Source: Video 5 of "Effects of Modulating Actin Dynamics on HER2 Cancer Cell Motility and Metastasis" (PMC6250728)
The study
The authors treat cultured human HER2-positive cancer cells with mycalolide B (Myc B), a marine toxin known to sever and cap actin filaments, and test what it does to the cells' growth, shape and movement.

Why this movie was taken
It is the toxin-treated half of a pair of scratch-wound invasion assays; Video 4 is the vehicle control (1% DMSO). SKOV3 human ovarian cancer cells were grown in a 96-well plate to about 90% confluence, a strip was scraped clear with a wound-making tool, 5% Matrigel was laid over the wound, and Myc B was added at 25 nM. Single-panel phase contrast from an IncuCyte ZOOM system, with no fluorescent marker. The cell-free wound runs horizontally across the field, with a cell sheet above and below. The movie covers 24 h; there is no printed clock or scale bar. The methods say images were taken every 2-3 h, but the file has about 25 distinct frames, so the frame interval is uncertain.

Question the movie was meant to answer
In the presence of Myc B, what do the cells bordering the Matrigel-covered wound do over 24 h, and does the cell-free area change?

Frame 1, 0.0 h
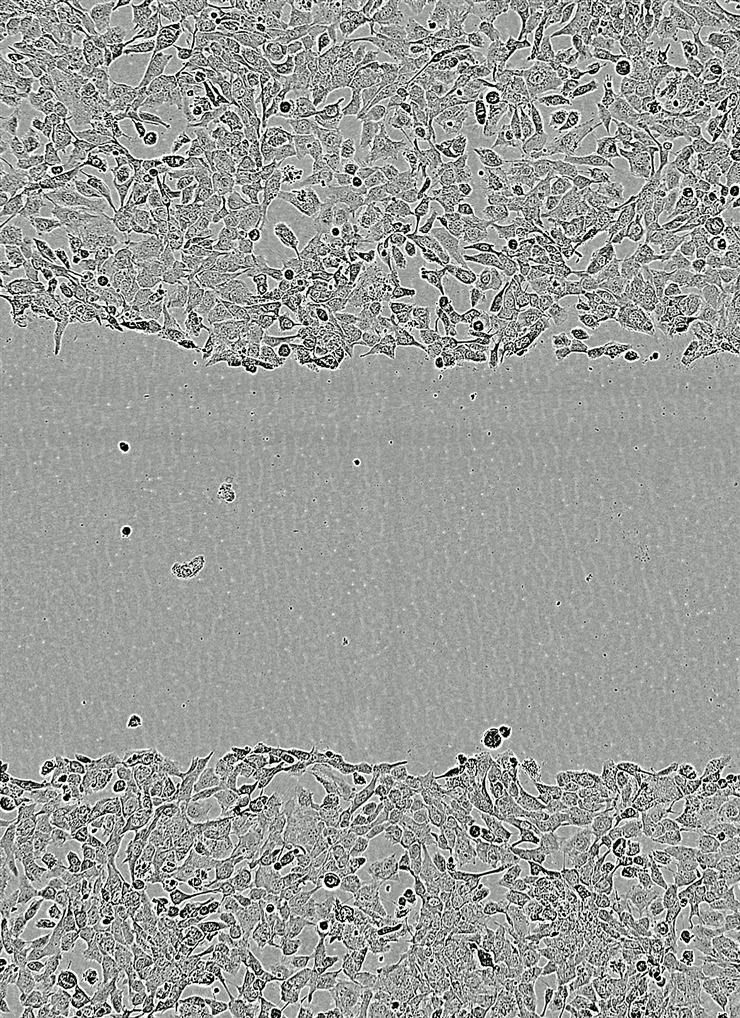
The SKOV3 cells form two facing sheets of ovarian carcinoma cells that have just lost their neighbours along a scraped strip. Cells at such an edge normally push out lamellipodia by polymerising branched actin, grip the substrate through integrins, and pull themselves forward with actomyosin. Here they must also work through thin Matrigel, a laminin- and collagen IV-rich gel, by deforming or digesting it. Mycalolide B attacks the shared engine: in biochemical work it severs filaments, caps their ends and binds monomers, so protrusion and traction should both suffer. The experiment asks whether 25 nM is enough to hold the edges in place.

At this point the cells still look well attached. Most are flat, polygonal or spindle-shaped, with thin tapered processes, and the sheets retain small gaps, as expected just short of confluence. Scattered compact, phase-dense round cells could be mitotic, loosely attached or dying; one frame cannot separate these. The margins are ragged, with some cells bunched and dense along them, probably from the scrape, and few edge cells show a broad lamella facing the wound. The strip holds only a few isolated round cells and fragments, probably scraping leftovers, so later occupation should come mainly from the margins. Any toxin effect cannot yet be judged.

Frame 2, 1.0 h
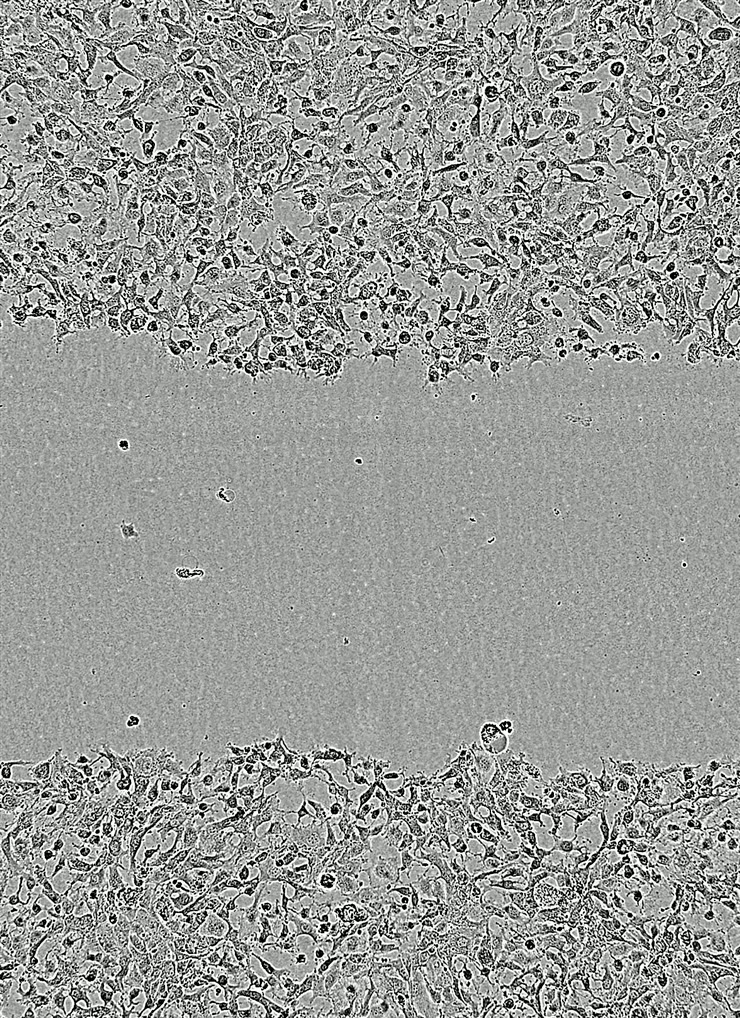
Within one frame interval, cells throughout both sheets have lost their spread shape. Many flat polygonal bodies have drawn in to compact, phase-dense ones with thin, branched arms, leaving small bare spaces that the arms cross, although patches of flatter cells persist. Because this reaches deep into the sheets, it looks like a response to the whole treatment rather than to the wound. In the vehicle movie the cells stay flat over the same interval, so scraping and adding Matrigel and medium are unlikely to explain it. It fits Myc B severing actin: with other actin poisons, the cell body collapses while remaining adhesions and microtubules hold out thin arms ("arborisation").

The margins have barely moved. Edge cells bear fine spikes instead of lamellae, and some reach slightly past the earlier edge, so not all can be retraction fibres. A round cell stranded in the wound has also become spiky. In HeLa cells given the related mycalolide A, such spikes contain tubulin but no F-actin and fail to form after nocodazole (PMC6525181), so these may likewise be pushed out by microtubules. Compaction alone does not show that the cells are dying.

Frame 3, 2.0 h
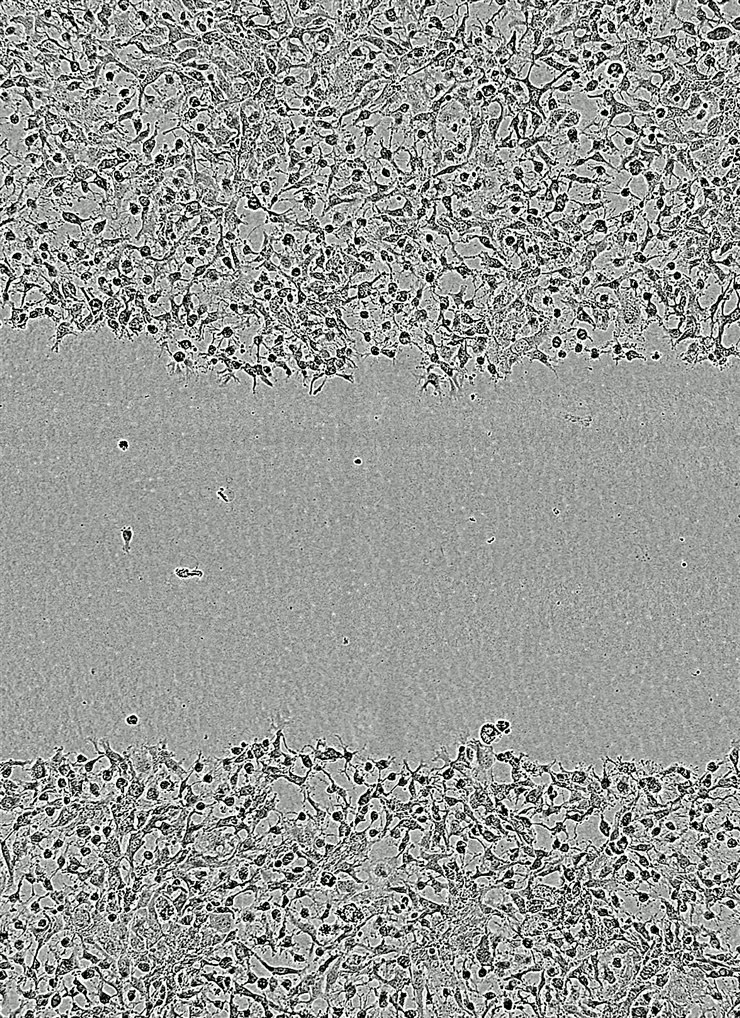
The SKOV3 cells continue to collapse inward, but those at the margins are still able to extend. Within both sheets, more cell bodies are now small, round and phase-dense, joined to the substrate or to neighbours by thin, branched arms, so the arborised state is deepening rather than recovering. A likely cause is residual actomyosin pulling on a severed, weakened network while scattered adhesions hold the arm tips.

Along the wound, several short spikes have become longer, thicker, sometimes forked processes. Their tips lie over substrate that was bare an hour ago, which supports true outgrowth over mere retraction fibres. The stranded cell in the wound has likewise changed from a spiky star to an elongated shape with a tail, so it is alive and can polarise without neighbours. Microtubules pushing against a softened cortex, or actin that 25 nM leaves intact, could drive this. Most edge cell bodies have hardly followed, and the cell-free area is nearly unchanged: cells are reaching without yet advancing as a sheet.

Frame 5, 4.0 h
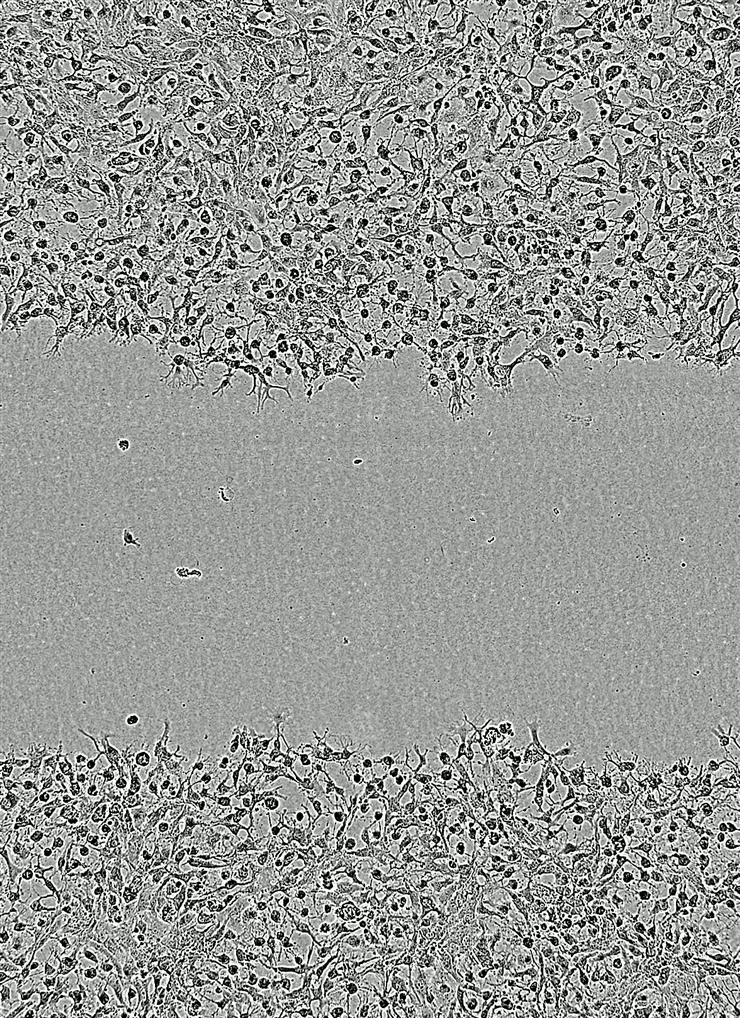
The edge cells keep building arms into the wound while most of their bodies stay anchored at the margin, so protrusion and translocation are becoming uncoupled. On both margins, processes have lengthened steadily over the two hours and forked into antler-like branches. A few on the lower margin end in small, flared tips, suggesting that some actin assembly survives locally, though without a broad lamellipodium. Microtubules probably stiffen the shafts. In one cluster on the upper margin, cell material has followed the branches slightly forward, but neighbouring stretches lined by round cells have hardly moved. Reach therefore varies from cell to cell, and the cell-free area is only about 9% below its starting value, much of that taken by arms; vehicle-treated sheets had closed about 20% by the same frame.

Inside the sheets, the collapse has stopped deepening. Rounded bodies with fine arms are at or near their commonest at 3-4 h and most have not respread, but they are no longer increasing steadily. The stranded cell has swung its tail to a new side while its body stays almost in place; its earlier elongation was therefore not stable, directed polarity. Weak traction, poor adhesion or resistance from Matrigel could each explain why bodies lag.

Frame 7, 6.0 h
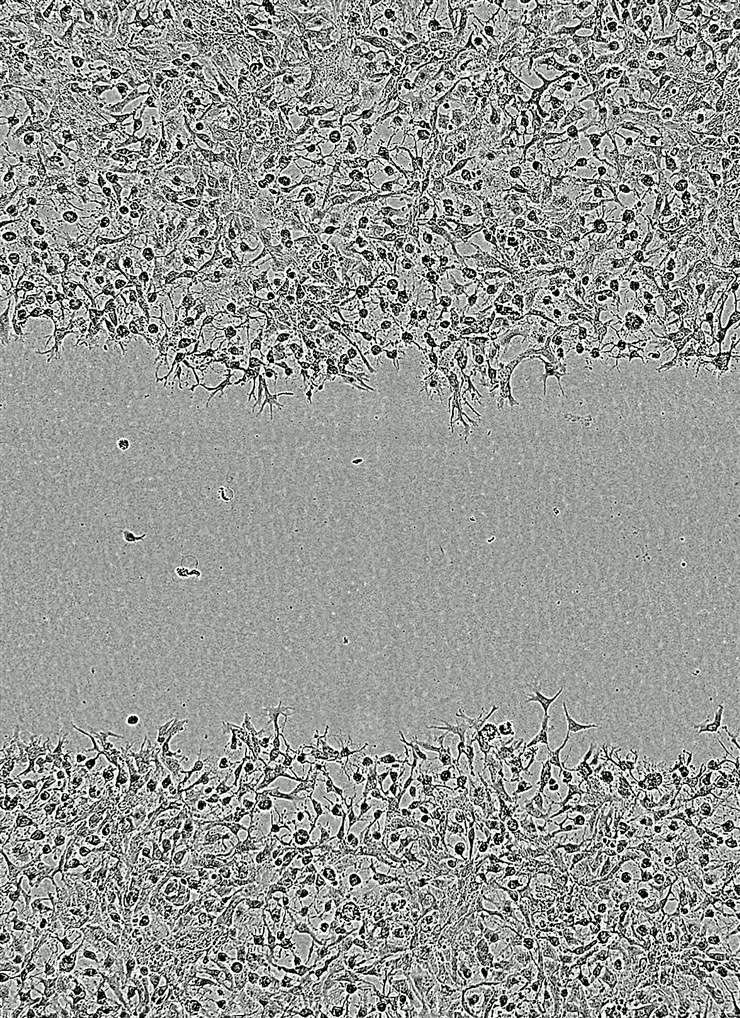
A few edge cells now appear to be moving their bodies as well as their arms, so the uncoupling seen at 4 h does not hold for every cell. On the lower margin, what were short flared processes have become two angular, star-shaped or triangular bodies well out in the wound, tethered to the sheet by long, thin tails. The leading tip has advanced at a steady rate over both hours rather than in a single jump. Another angular cell has moved out further along the same margin. Such compact, flared fronts suggest that some actin-driven protrusion and traction survive 25 nM Myc B, while the long tails probably reflect slow rear release. Swollen arm tips could mimic bodies here, since nuclei are not labelled.

On the upper margin, the branched cluster keeps lengthening, and neighbouring cells stretch around a small gap, but most of the front stays put. The stranded cell lengthens its tail without travelling. Deep inside the sheets the first cells are flattening again: compact, phase-dense bodies have become somewhat scarcer since 3-4 h and patches of broad, granular cells appear between them, while rounded, arborised cells stay common near the margins. The wound is being entered by individual cells, not closed by a sheet.

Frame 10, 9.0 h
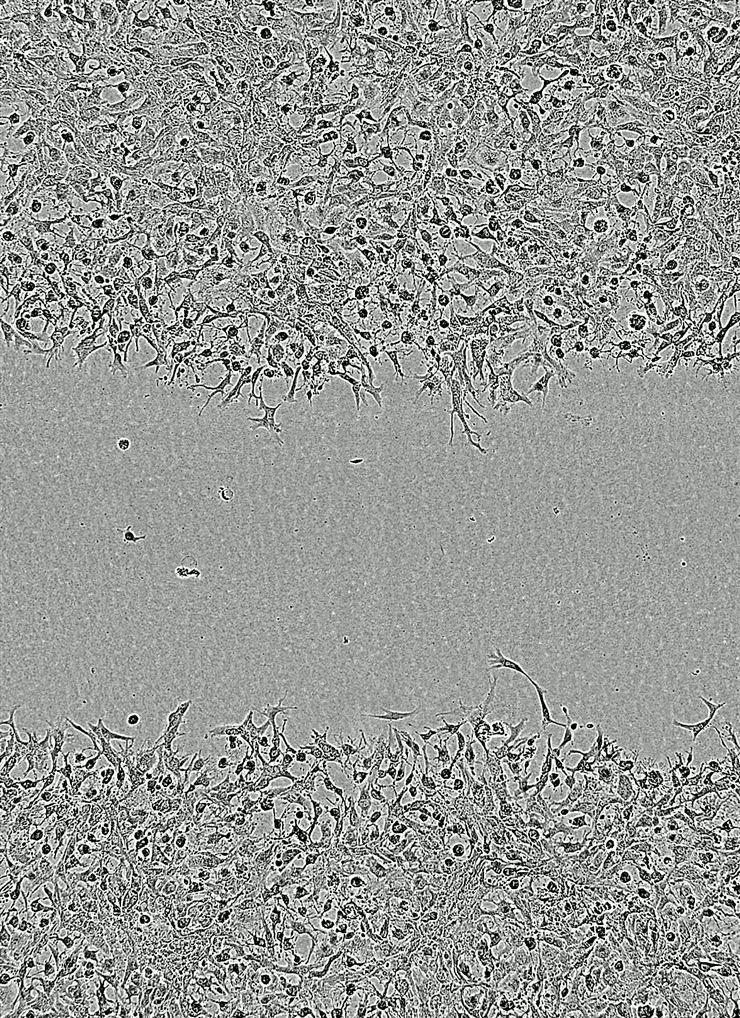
The SKOV3 sheets continue to respread, so the collapse of the first hours is partly reversing. Deep in both sheets, compact, phase-dense cells now cover roughly 40% less area than at their peak, and more cells have flat, granular bodies that fill gaps, although many rounded, arborised cells remain, especially near the margins. The cells are probably rebuilding enough actin network to support spreading, perhaps because free toxin is depleted or new actin is made. Phase contrast cannot show this, but a LifeAct-labelled SKOV3 cell in 25 nM Myc B, filmed for up to 6 h in the same study, shrinks to about a fifth of its area and then respreads with patchy actin instead of long stress fibres.

Movement into the wound is still by single cells. On the upper margin, a branched process has become a star-shaped body still tethered to the sheet, while the central cluster fills its thick shafts with cell material. On the lower margin, one spindle cell seems to have separated, and the leading cell turns sideways on a long stalk. Its triangular neighbour from 6 h shrank away within an hour, leaving beads, so it may have been only a swollen arm tip. The stranded cell keeps its tail and adds several spikes without travelling. Most of the wound remains open.

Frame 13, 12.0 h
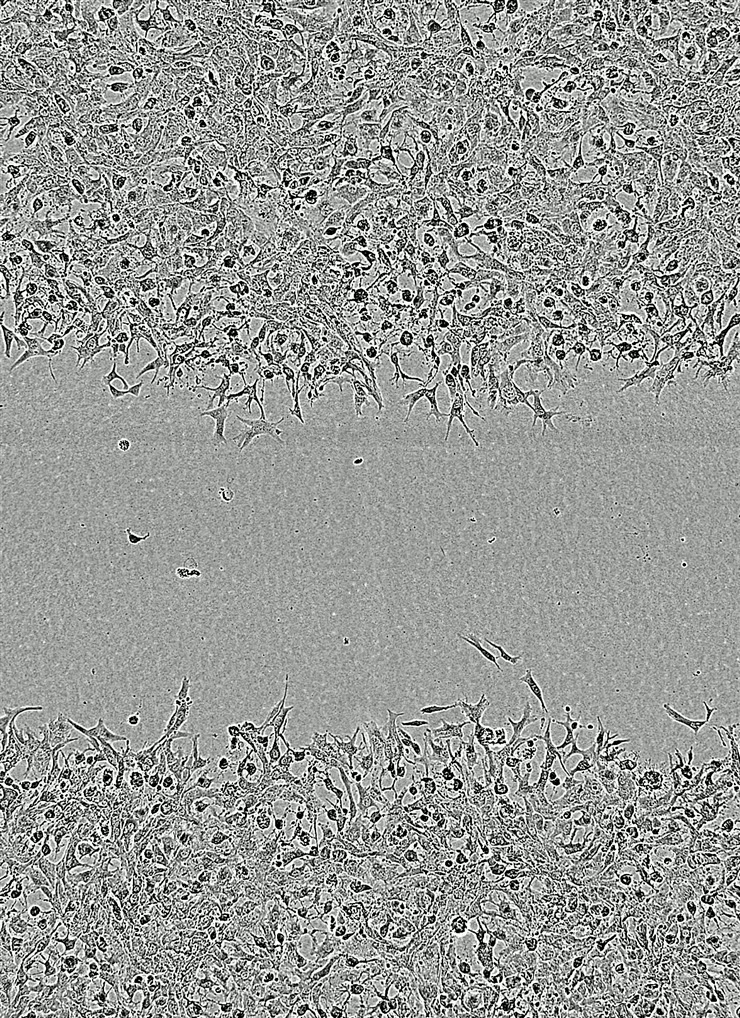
The leading cell on the lower margin appears to have divided, so SKOV3 cells in 25 nM Myc B can probably still complete mitosis. It rounded into a dense ball by 10 h, trailing a thin fibre; by 11 h two small spiky cells lay there, and by 12 h they were separate, parallel spindles. Rounding and cytokinesis both need cortical actomyosin, so enough of it probably survives or has been rebuilt. Its "stalk" at 9 h evidently included a second cell, which has separated as a spindle.

On the upper margin, the star-shaped cell has spread into a broad, flat, angular body and a neighbour has gained a wide foot, the kind of shape local actin assembly and firmer adhesion would give. The central cluster has exchanged its long arm for separate star-shaped cells with little net advance. Inside the sheets respreading continues, while rounded, arborised cells linger, especially near the margins. The stranded cell merely reshapes; the wound remains mostly open.

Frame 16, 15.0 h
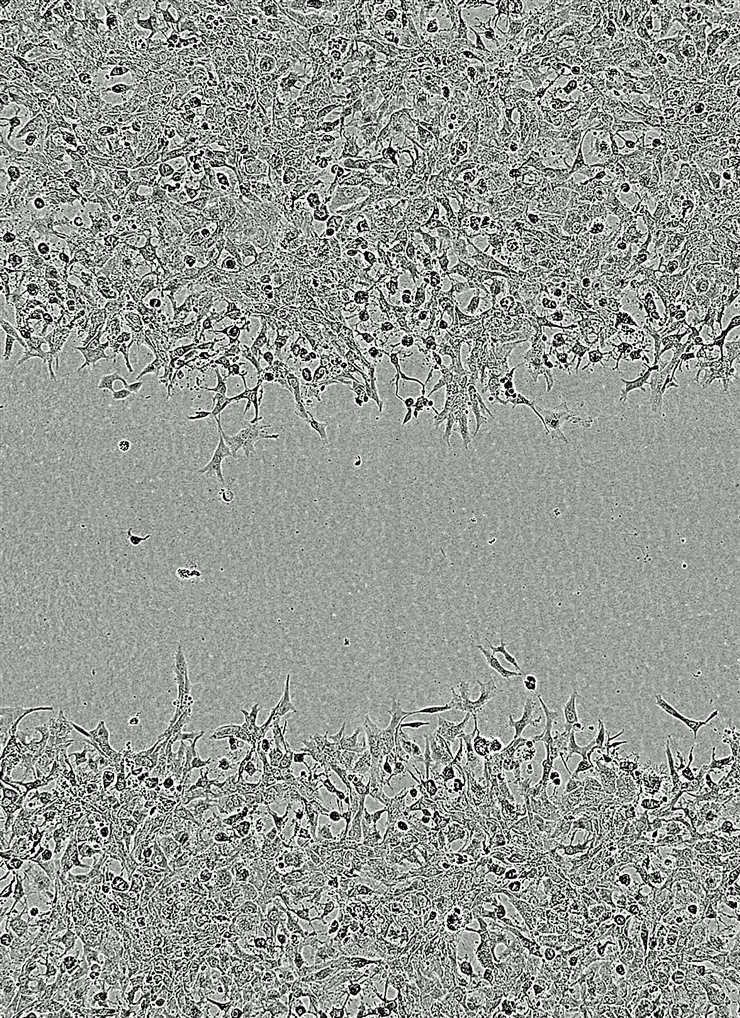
The recovering SKOV3 cells now show more traction at the upper margin: one pulls its body forward, while others flatten together. The cell beside the broad, flat one sends a long process into the wound by 13-14 h. By 15 h its triangular body lies ahead, with only a thin tether to the sheet, while its flat neighbour stays put. The central cluster has flattened into a granular fan with several pointed fingers, perhaps because actin assembly and adhesion are returning along a shared front. Recovery is uneven, though: the star-shaped cell next to it collapses between 14 and 15 h into small, dense lobes, which could be retraction, division or death.

On the lower margin, the detached spindle rounds by 14 h and is two-lobed at 15 h, which looks like an attempt at division, though the lobes have neither separated nor respread. The earlier daughters stay close together with little net advance. Both sheets keep filling their gaps, but the cell-free area has hardly changed over these three hours, so regained spreading is not yet carrying the front forward.

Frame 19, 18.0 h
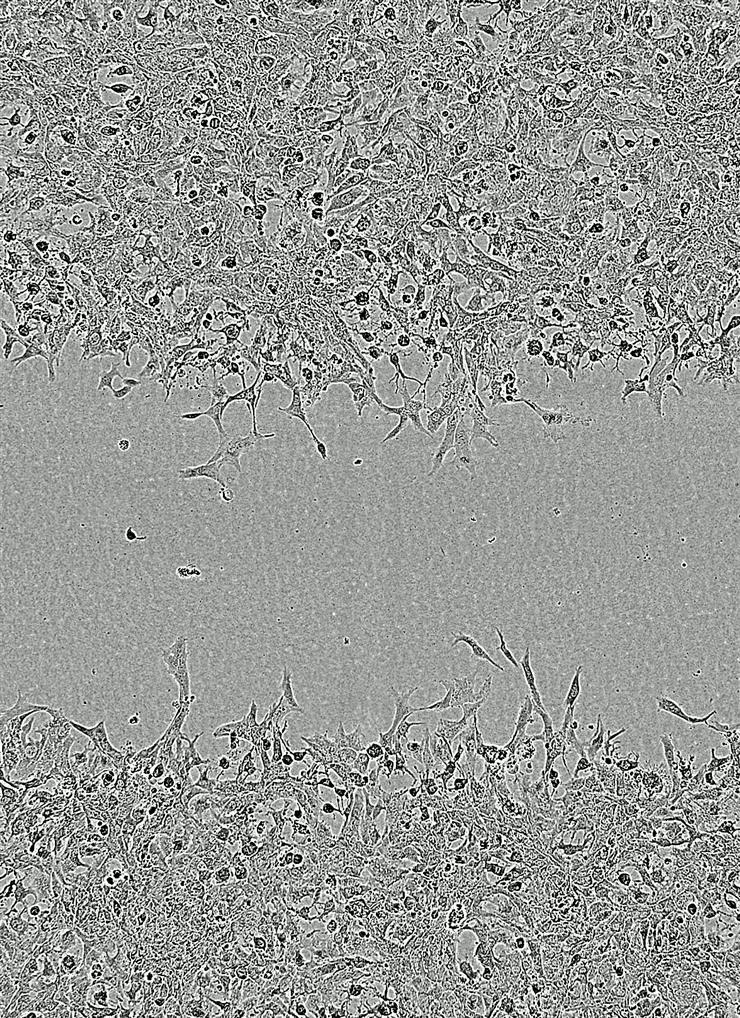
The SKOV3 cells at the edges keep regaining spread, adherent shapes, but protrusion still brings little net travel. On the upper margin, the star-shaped cell that had collapsed into dense lobes respreads within an hour into a flat, several-pointed body, which argues against death and for transient retraction or division. The central fan lengthens into several thick, granular fingers reaching further into the wound, probably through renewed actin assembly and adhesion. A nearby arm extends quickly by 16 h, then stalls as its tip shrinks to a dense bulb, so an advance is not always secured. The triangular cell turns sideways along its flat neighbour rather than going further in.

On the lower margin, the two-lobed cell has respread by 16 h as a single spindle, meeting a strand that was already growing out from the sheet. No separate second daughter appears, so the division may have failed, or the lobes may have been transient rounding. Failed cytokinesis leaving two nuclei in one cell is the usual outcome of low-dose mycalolide A in HeLa cells (PMC6525181), but nuclei are not visible clearly enough here to tell. The earlier daughters draw slightly apart. Rounded cells still line both margins, and most of the wound stays open.

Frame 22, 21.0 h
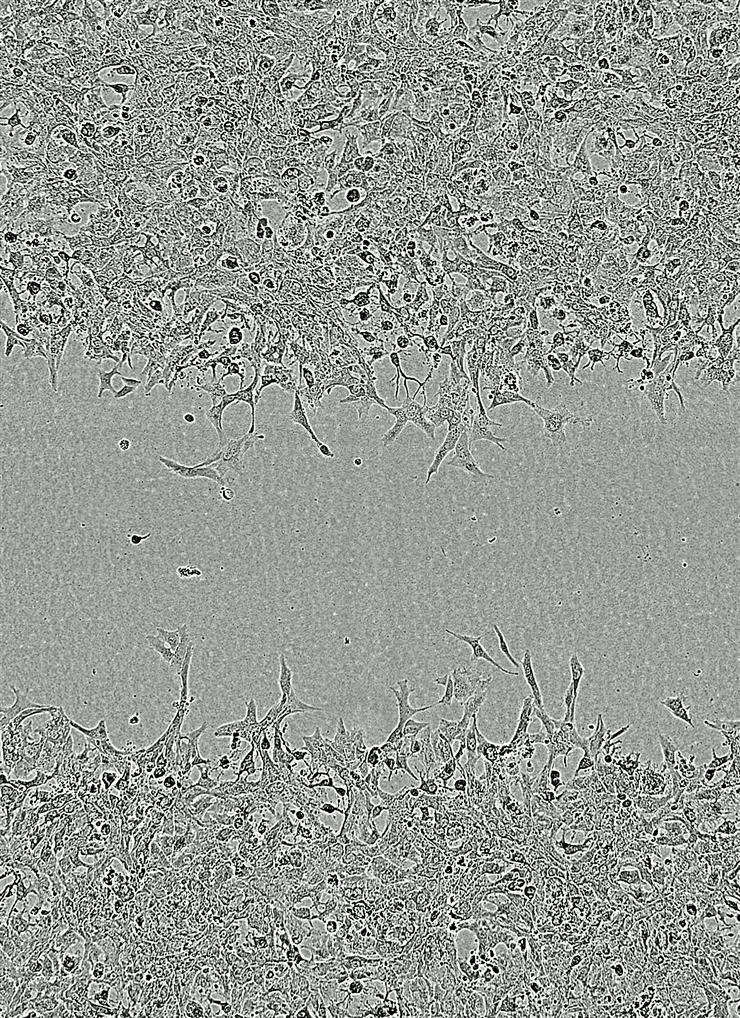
The SKOV3 cells can extend and respread, but they do not reliably turn an arm into a foothold. On the upper margin, a sideways-reaching arm swells at its tip by 19 h, and by 20 h the tip is a dense body alone in the wound while the arm has gone. It probably snapped or was retracted, leaving a fragment or small cell behind, as expected if the cell cannot bring its rear and body forward. The bulb-tipped arm nearby stays stalled, the central fan pushes one finger a little further and then holds, and the triangular cell stretches along the margin.

On the lower margin, a tethered spindle rounds by 19 h, stays compact at 20 h, and by 21 h is a small angular body without its tether. This could be division or transient retraction; two daughters are not resolved. The leftmost column widens into several lobes or cells at its tip. The earlier daughters and the stranded cell hardly travel, so most of the wound remains open.

